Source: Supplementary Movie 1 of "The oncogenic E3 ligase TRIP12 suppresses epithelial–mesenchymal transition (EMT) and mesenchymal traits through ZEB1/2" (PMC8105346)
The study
The authors deplete TRIP12 with shRNA, or express extra TRIP12, in MCF10A, an immortalised human breast epithelial cell line, and test what this does to cell adhesion genes, cell shape and cell movement.

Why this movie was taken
It is the control in a scratch wound assay. The cells carry a control shRNA (shControl) and the empty expression vector (LHCX-vector), so TRIP12 is neither depleted nor added. Cells were plated densely overnight in serum-free medium with additives, scratched vertically with a 10 µl pipette tip, washed and imaged live. Single panel, greyscale transmitted light, no fluorescent marker described; the version without cell tracking lines. The cell-free area in the first frame is the scratch. 10X magnification; one image every 0.5 h; 46 frames, no clock printed. Scale bar 100 µm (red, bottom right).

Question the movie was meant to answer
How do control cells move after the scratch, both as a population and as individual cells, for comparison with cells whose TRIP12 level is changed?

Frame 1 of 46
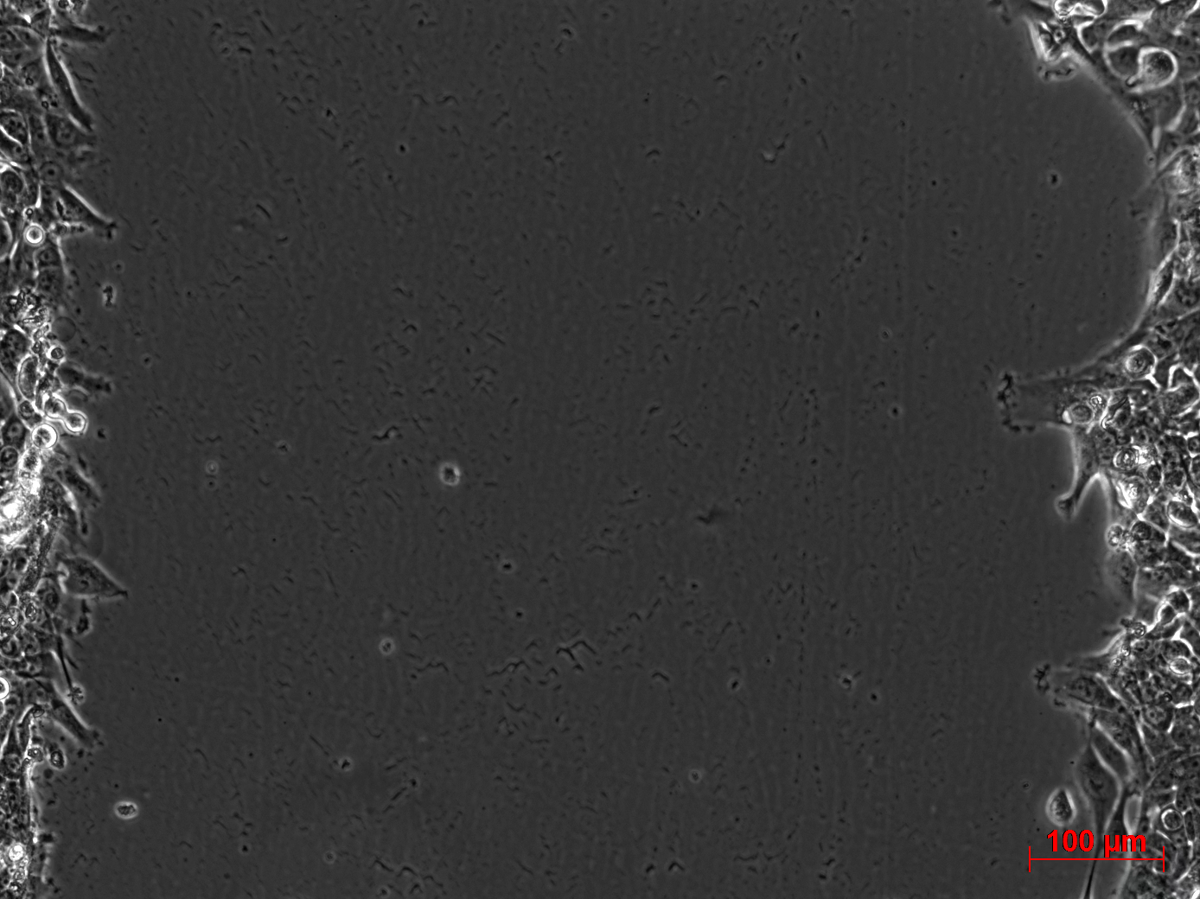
MCF10A breast epithelial cells normally form a sheet held together by cadherin junctions, and here a pipette tip has torn a strip out of that sheet. In other studies, losing neighbours on one side frees edge cells from contact restraint. Rac- and Arp2/3-driven actin then pushes lamellipodia onto the open surface, new integrin adhesions give traction, and junctions pass the pull to follower cells, so the sheet tends to advance together. These cells have normal TRIP12, so the movie sets the baseline: how fast the edges advance, and how far cells stay attached or move singly. Closure over about 22 h could also include some division.

The wound is fresh and essentially empty, roughly 700–750 µm wide, with only scattered rounded cells or fragments left on the substrate. Edge cells have already begun to polarise. Along one margin many individual cells point short, tapered processes into the gap; along the other, a few broader, ruffled protrusions stand out between smooth concave arcs, which suggests an edge under tension, though uneven tearing could also shape it. Bright, rounded cells clustered at the margins are probably damaged or loosened by the scratch. Whether these protrusions produce net migration cannot be judged yet.

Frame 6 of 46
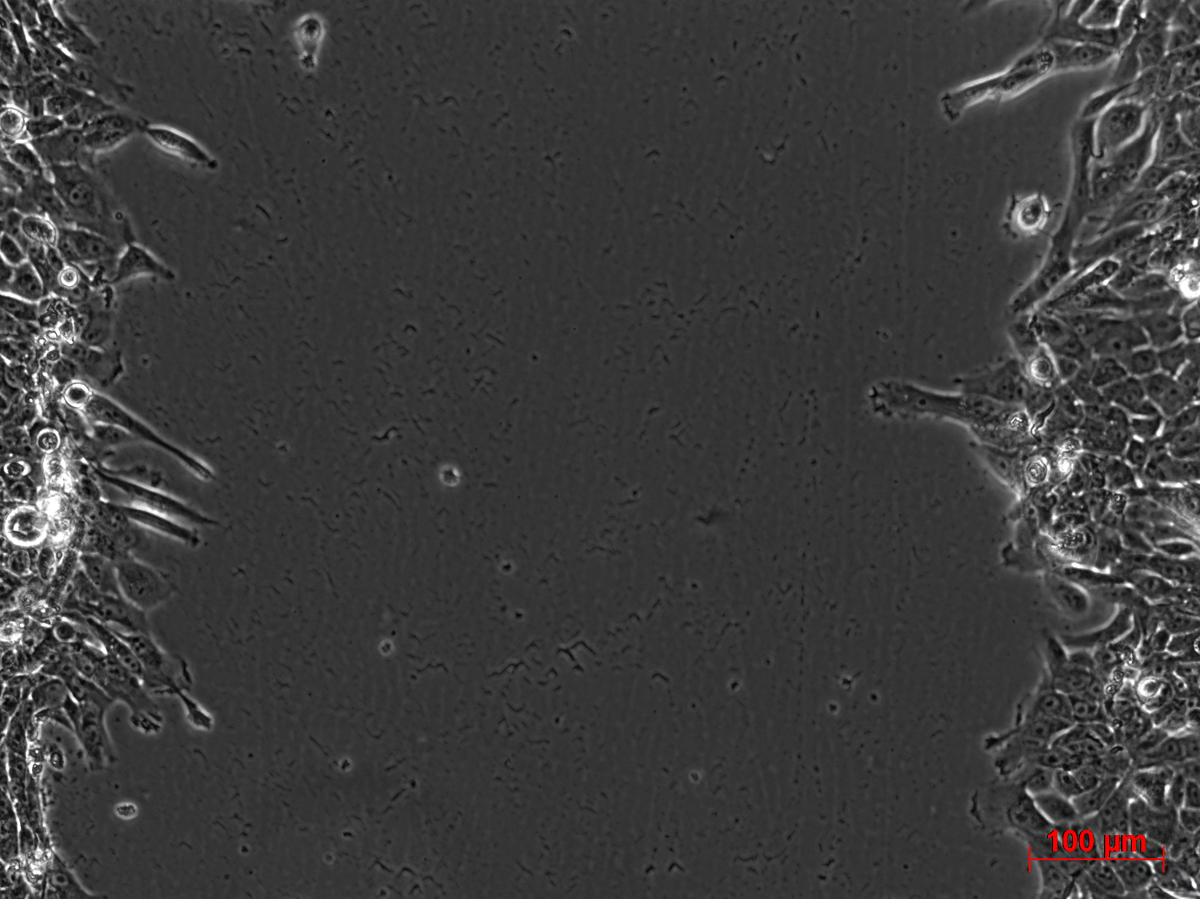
Both margins have now turned their protrusions into net migration, mostly as connected sheets. Over 2.5 h the more advanced parts of the edge moved roughly 50–80 µm inward, though unevenly: the lower part of one margin lags. Behind the opposite front, the cells look flatter and more clearly outlined while staying packed together. Spreading and forward crawling therefore probably both contribute, with junctions keeping followers coupled to the front.

Some edge cells behave like leaders. One broad protrusion narrowed into a finger with a ruffled tip, advancing about 100 µm, fastest early and slower later, while its rear stayed joined to the sheet. This fits actin-driven extension, with follower attachment perhaps limiting its pace. On the facing margin, several spindle-shaped cells reach into the gap. A large concave arc has partly filled with elongated cells, so active crawling, not just edge tension, reshapes the border.

Proliferation is already running: in each sheet, one cell rounded into a bright sphere, split into two within half an hour, and flattened over the next. Another cell rounded at the edge has no visible partner, so detachment, death or coming division remain open.

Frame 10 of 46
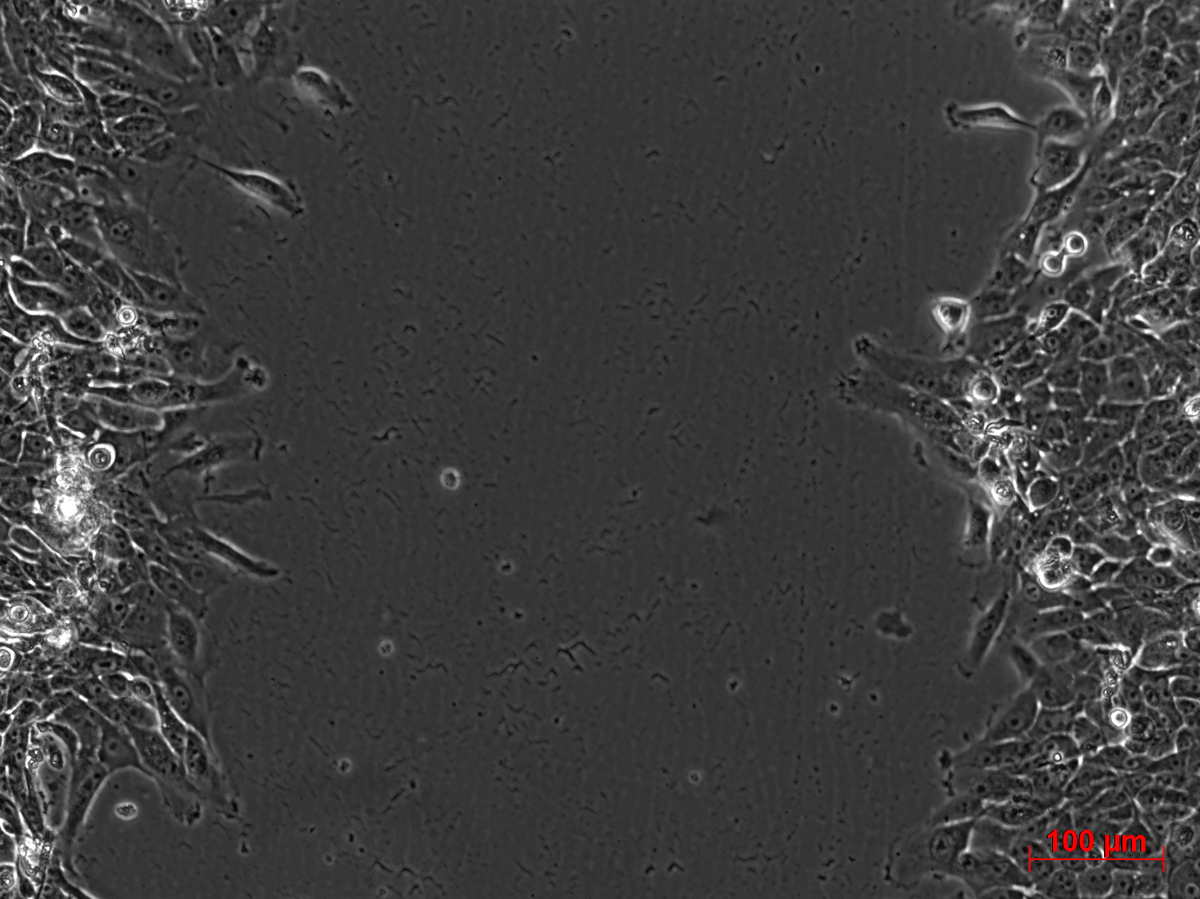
The sheet keeps closing the wound, and followers are now catching up with the leaders. The early finger's tip gained only about 20–25 µm in 2 h, while its base broadened into a wedge and a second cell pushed out its own ruffled tip beside it. This supports the idea that follower attachment sets the pace. Much of the opposite front and the lower part of this one advanced roughly 40–60 µm.

Single cells explore less steadily. The rounded cell beside the finger re-spread against the edge, which argues against death, then crawled about 50 µm per half hour toward the finger. It stretched far into the gap on a thin tail and, within half an hour, shortened into a compact, bright cell again. Probably its front adhesions gave way and actomyosin pulled it back. Across the wound, a spindle cell instead moved persistently, about 60 µm, ahead of its neighbours.

A bright, dumbbell-shaped doublet just behind the front is probably a cell finishing division, so proliferation may also contribute.

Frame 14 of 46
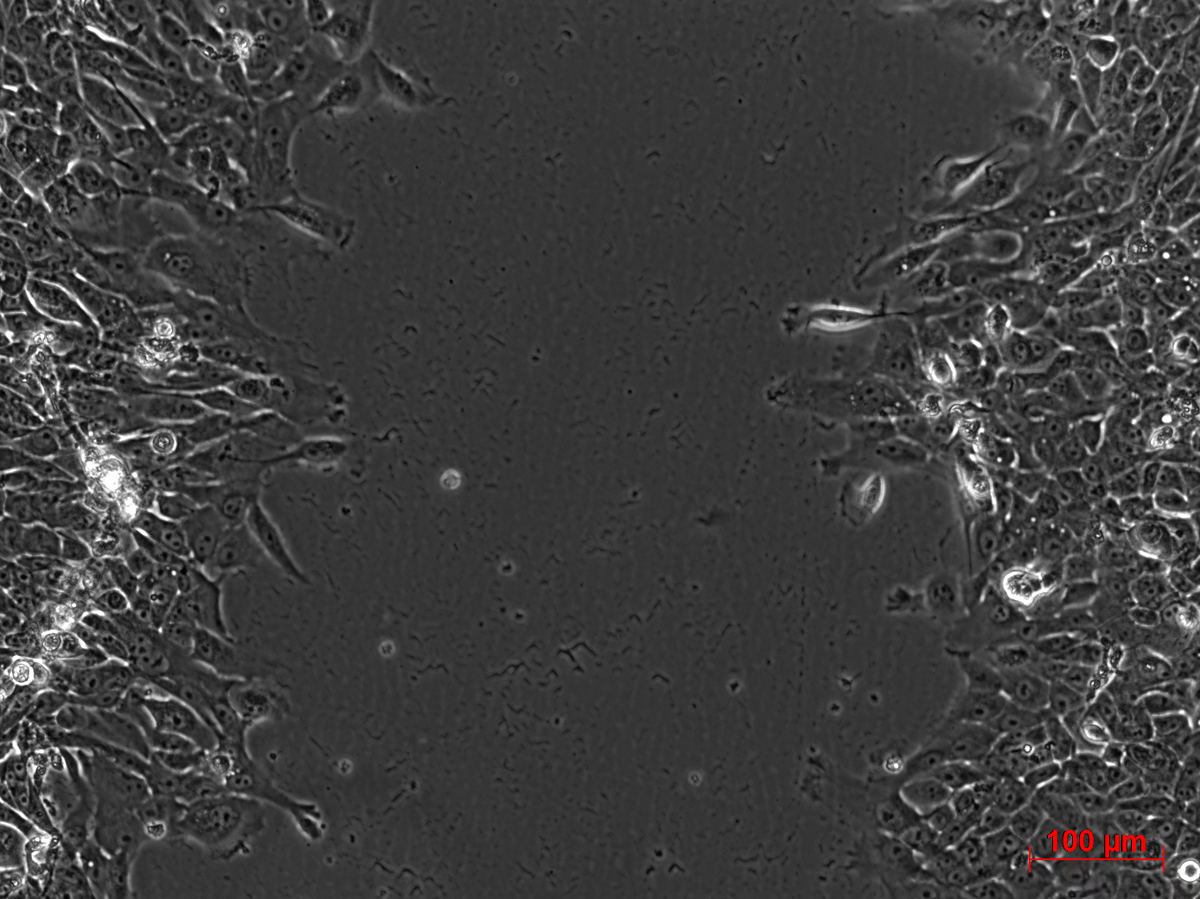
The sheet is consolidating behind its pioneers. On the margin facing the wedge, flattened followers filled the space behind two spindle cells that had been ahead, and a lower concave bay filled as its front advanced about 90–100 µm. The wedge tip gained roughly 50 µm, faster than in the last interval, which fits an alternation of leader extension and follower catch-up. The narrowest gap fell from about 430 to 310 µm, while the sheet below the wedge lagged.

Individual cells show the crawl cycle. One thin edge cell lengthened, broadened into a fan-shaped ruffled front, then carried its body forward and left a narrow tail, probably actin-driven extension followed by myosin contraction. The compact cell near the wedge stayed rounded for about an hour, then re-spread as a single spindle extending past its neighbours, so this rounding was reversible rather than mitotic.

Division continues beside the migration. The bright doublet flattened back into the layer within about an hour, as daughters do, and on the facing margin a cell near the edge rounded, split into two and flattened in about an hour.

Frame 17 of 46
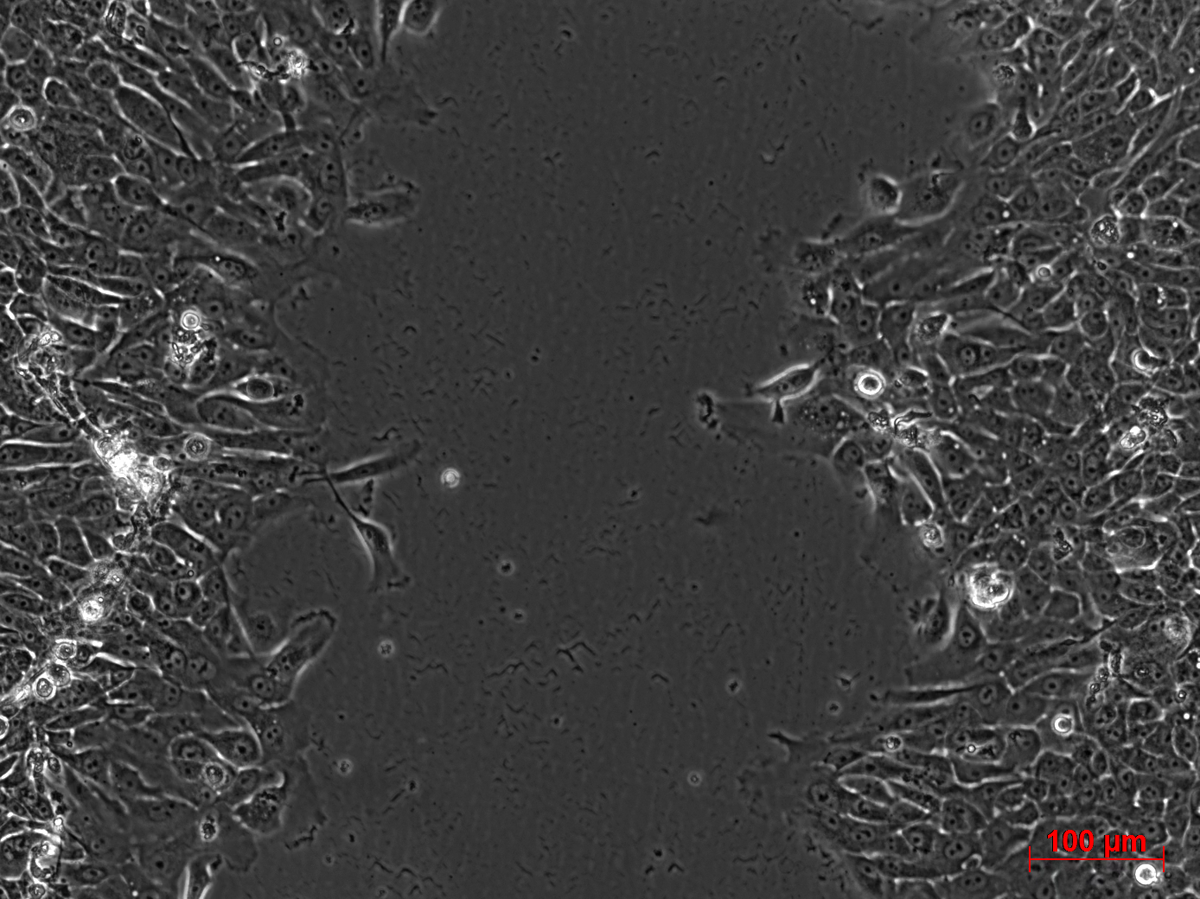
The wound is closing mainly because the sheets themselves are moving, not just their leading cells. Rounded cells and debris lying 50–100 µm behind the wedge tip were carried about 40–50 µm toward the gap with the surrounding monolayer, nearly matching the tip's roughly 50 µm gain. On the facing side, similar material deeper in the sheet moved only about 20–25 µm while much of its front moved about 40 µm. Motion thus fades with depth, as expected if front cells pull followers through junctions, though spreading could add to it. The narrowest gap fell from about 310 to 210 µm, and the formerly lagging sheet below the wedge advanced about 50 µm.

Single cells are less steady. The spindle beside the wedge shortened, stretched far ahead across the wedge's flank, then shortened again with several processes, probably testing adhesions that failed to hold. Opposite, one spindle shot forward within half an hour, then turned sideways along the edge while its tail stayed anchored. Well behind the wedge-side front, one cell rounded, split into two and flattened within about 1.5 h, so division occurs inside the moving sheet.

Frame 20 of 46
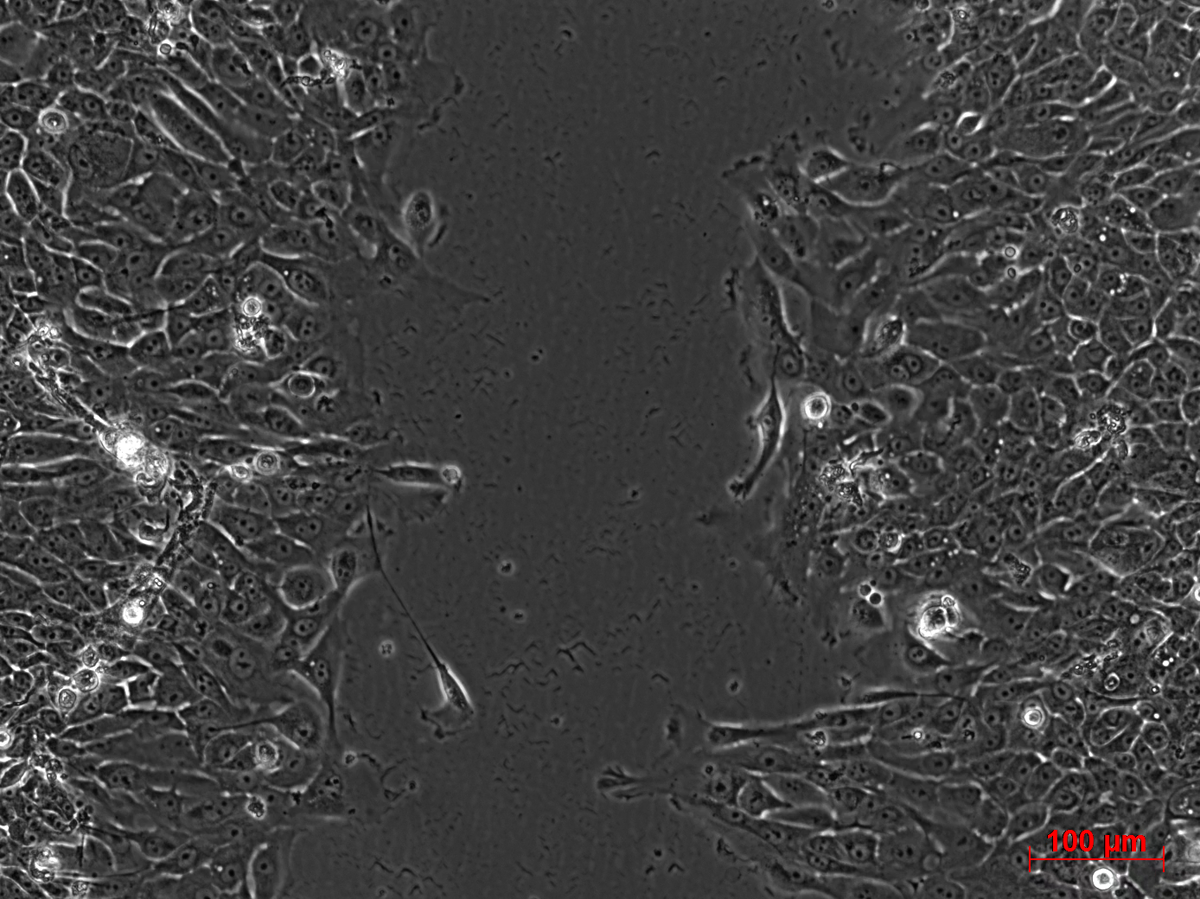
Leadership passes from the wedge to other parts of the front while followers fill in behind. The wedge's ruffled tip gains no ground and even withdraws slightly, but its flanks come forward about 50–80 µm, turning the wedge into a broad front. The spindle beside it swings from pointing into the gap to lying along the edge, so a pioneer's direction is easily lost. Below, the formerly lagging sheet now leads: its body advances roughly 50–80 µm and a fan-tipped process reaches about 125 µm farther than before. Rounded cells riding on the wedge's sheet travel about 45 µm, but those deeper only 20–30 µm, again consistent with pulling through junctions.

On the facing margin, followers fill the bay. One spindle cell surges about 65 µm in half an hour, then curves along the wound, its fan-shaped front trailing a thin tail still joined to the sheet. Its front probably outpaces rear release, leaving it tethered rather than truly independent.

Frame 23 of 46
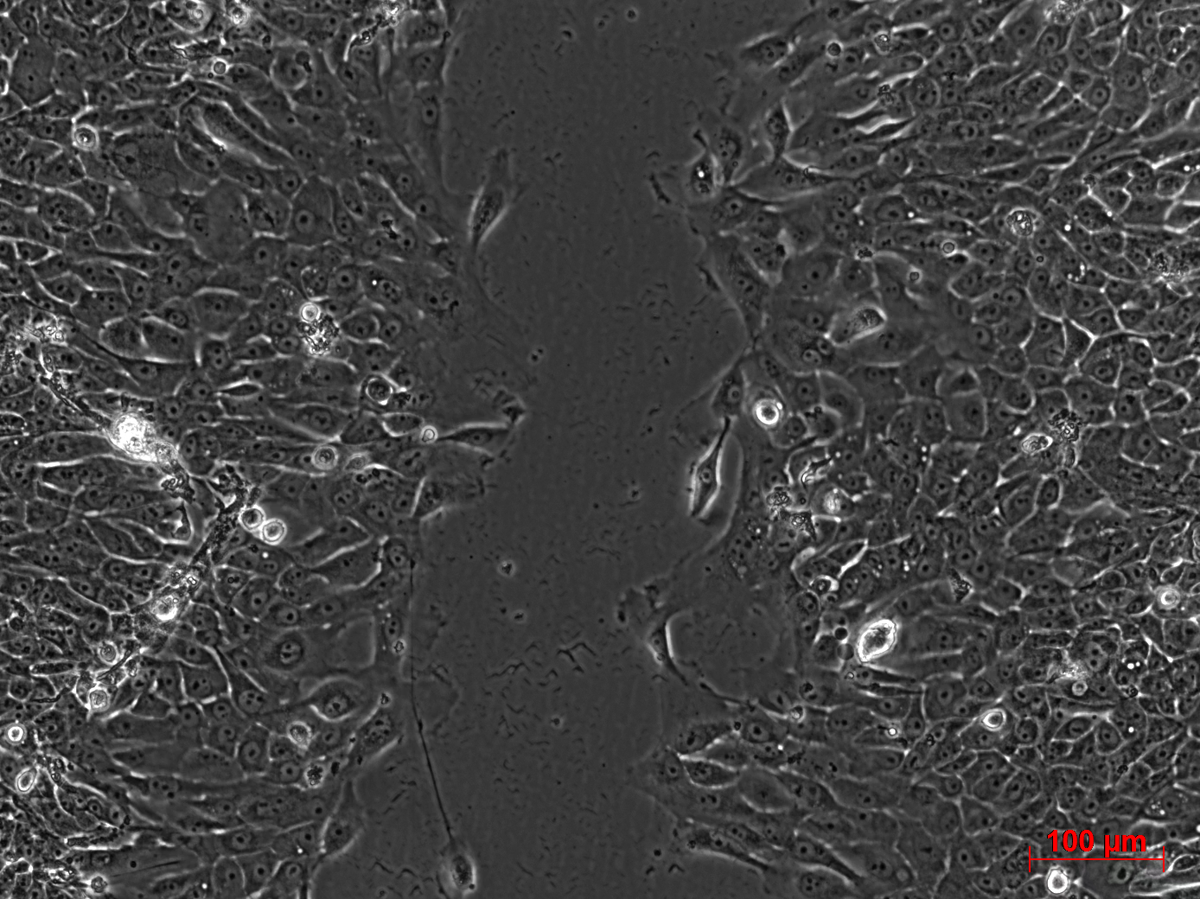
Both sheets are still closing the wound together while individual leads are won and lost. The front facing the wedge advances about 50–60 µm. Rounded cells and debris near it travel about 45 µm but only 10–25 µm deeper in, again consistent with pulling through junctions. A compact edge cell there re-spreads into a pioneer, narrowing the tightest gap to about 100 µm.

The tethered cell crawls about 130 µm along the wound, fastest mid-interval, then slows and rounds. Its tail stretches to roughly 200 µm without visibly breaking, so its rear has still not released.

Below the wedge, the far-reaching fan-tipped process withdraws within half an hour. Cells from either side of the neighbouring bay then reach toward each other and bridge its mouth, apparently leaving a bare pocket behind them. Contact between protrusions can thus reconnect parts of one front.

Inside the facing sheet, a cell thickened and sharpened its outline, and half an hour later two equal, bright rounded cells sit in its place: a division.

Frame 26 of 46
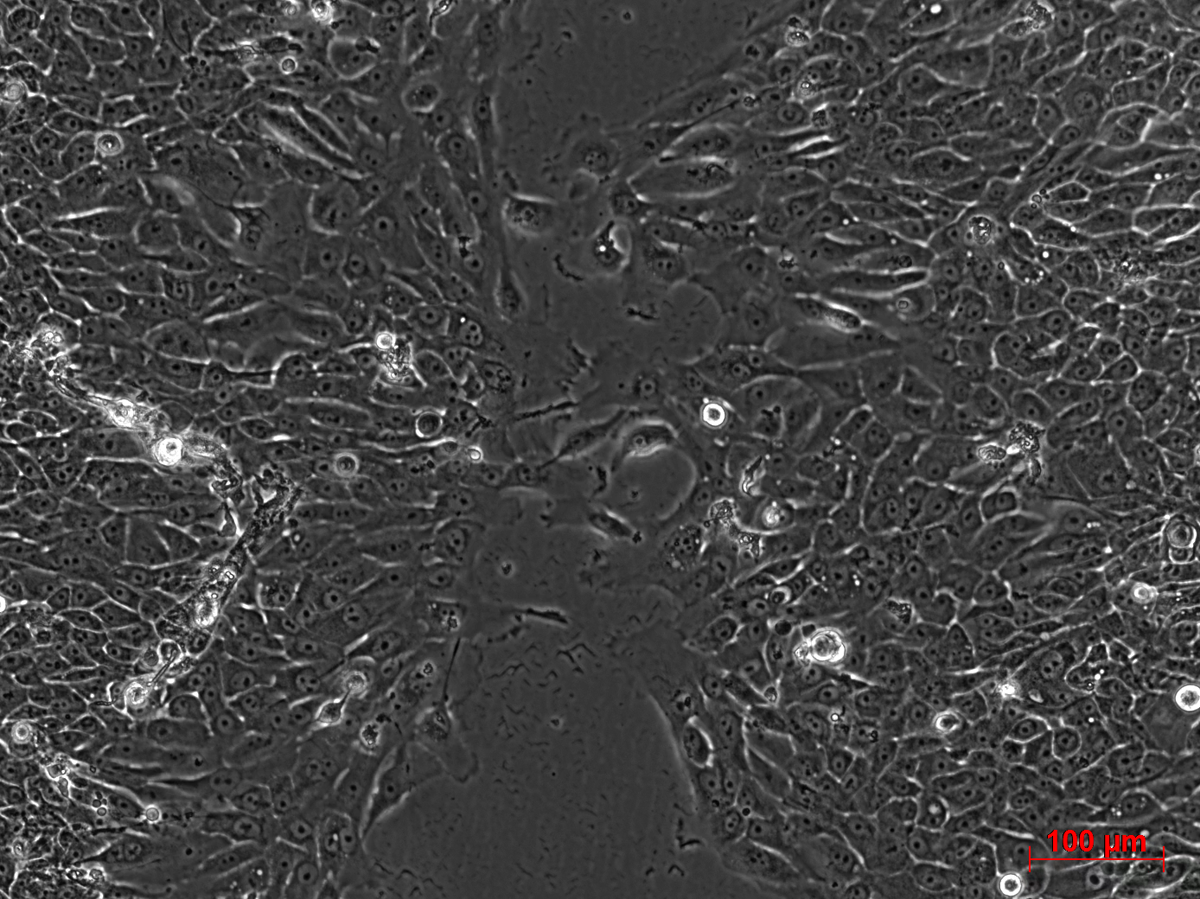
The two sheets have now met, so closure is shifting from crawling across open surface to joining opposing fronts. Spindle pioneers from the facing sheet reached out, one by about 65 µm in half an hour before partly withdrawing, and by the end overlap or touch cells from the wedge's side. One cell that had bridged the bay on the wedge's side pulled away from its sheet, crawled into the gap apparently free for about an hour, and came to lie at the new contact. The wound is thus split by a cellular bridge. New cadherin junctions probably follow, but this contrast cannot show them.

The sheets still travel behind the contact. On the wedge's side, rounded cells moved about 40 µm and deeper ones 30–35 µm; the facing sheet slows more steeply, to about 20 µm deep inside. Below the bridge, the wedge-side edge has become a smooth arc lined by elongated cells and withdrew slightly, perhaps under tension.

The tethered cell apparently recoiled about 90 µm along its tail within half an hour and rejoined its own front, consistent with an anchored rear and contraction. The bare pocket filled in, and the daughters of the recent division flattened into the sheet within half an hour.

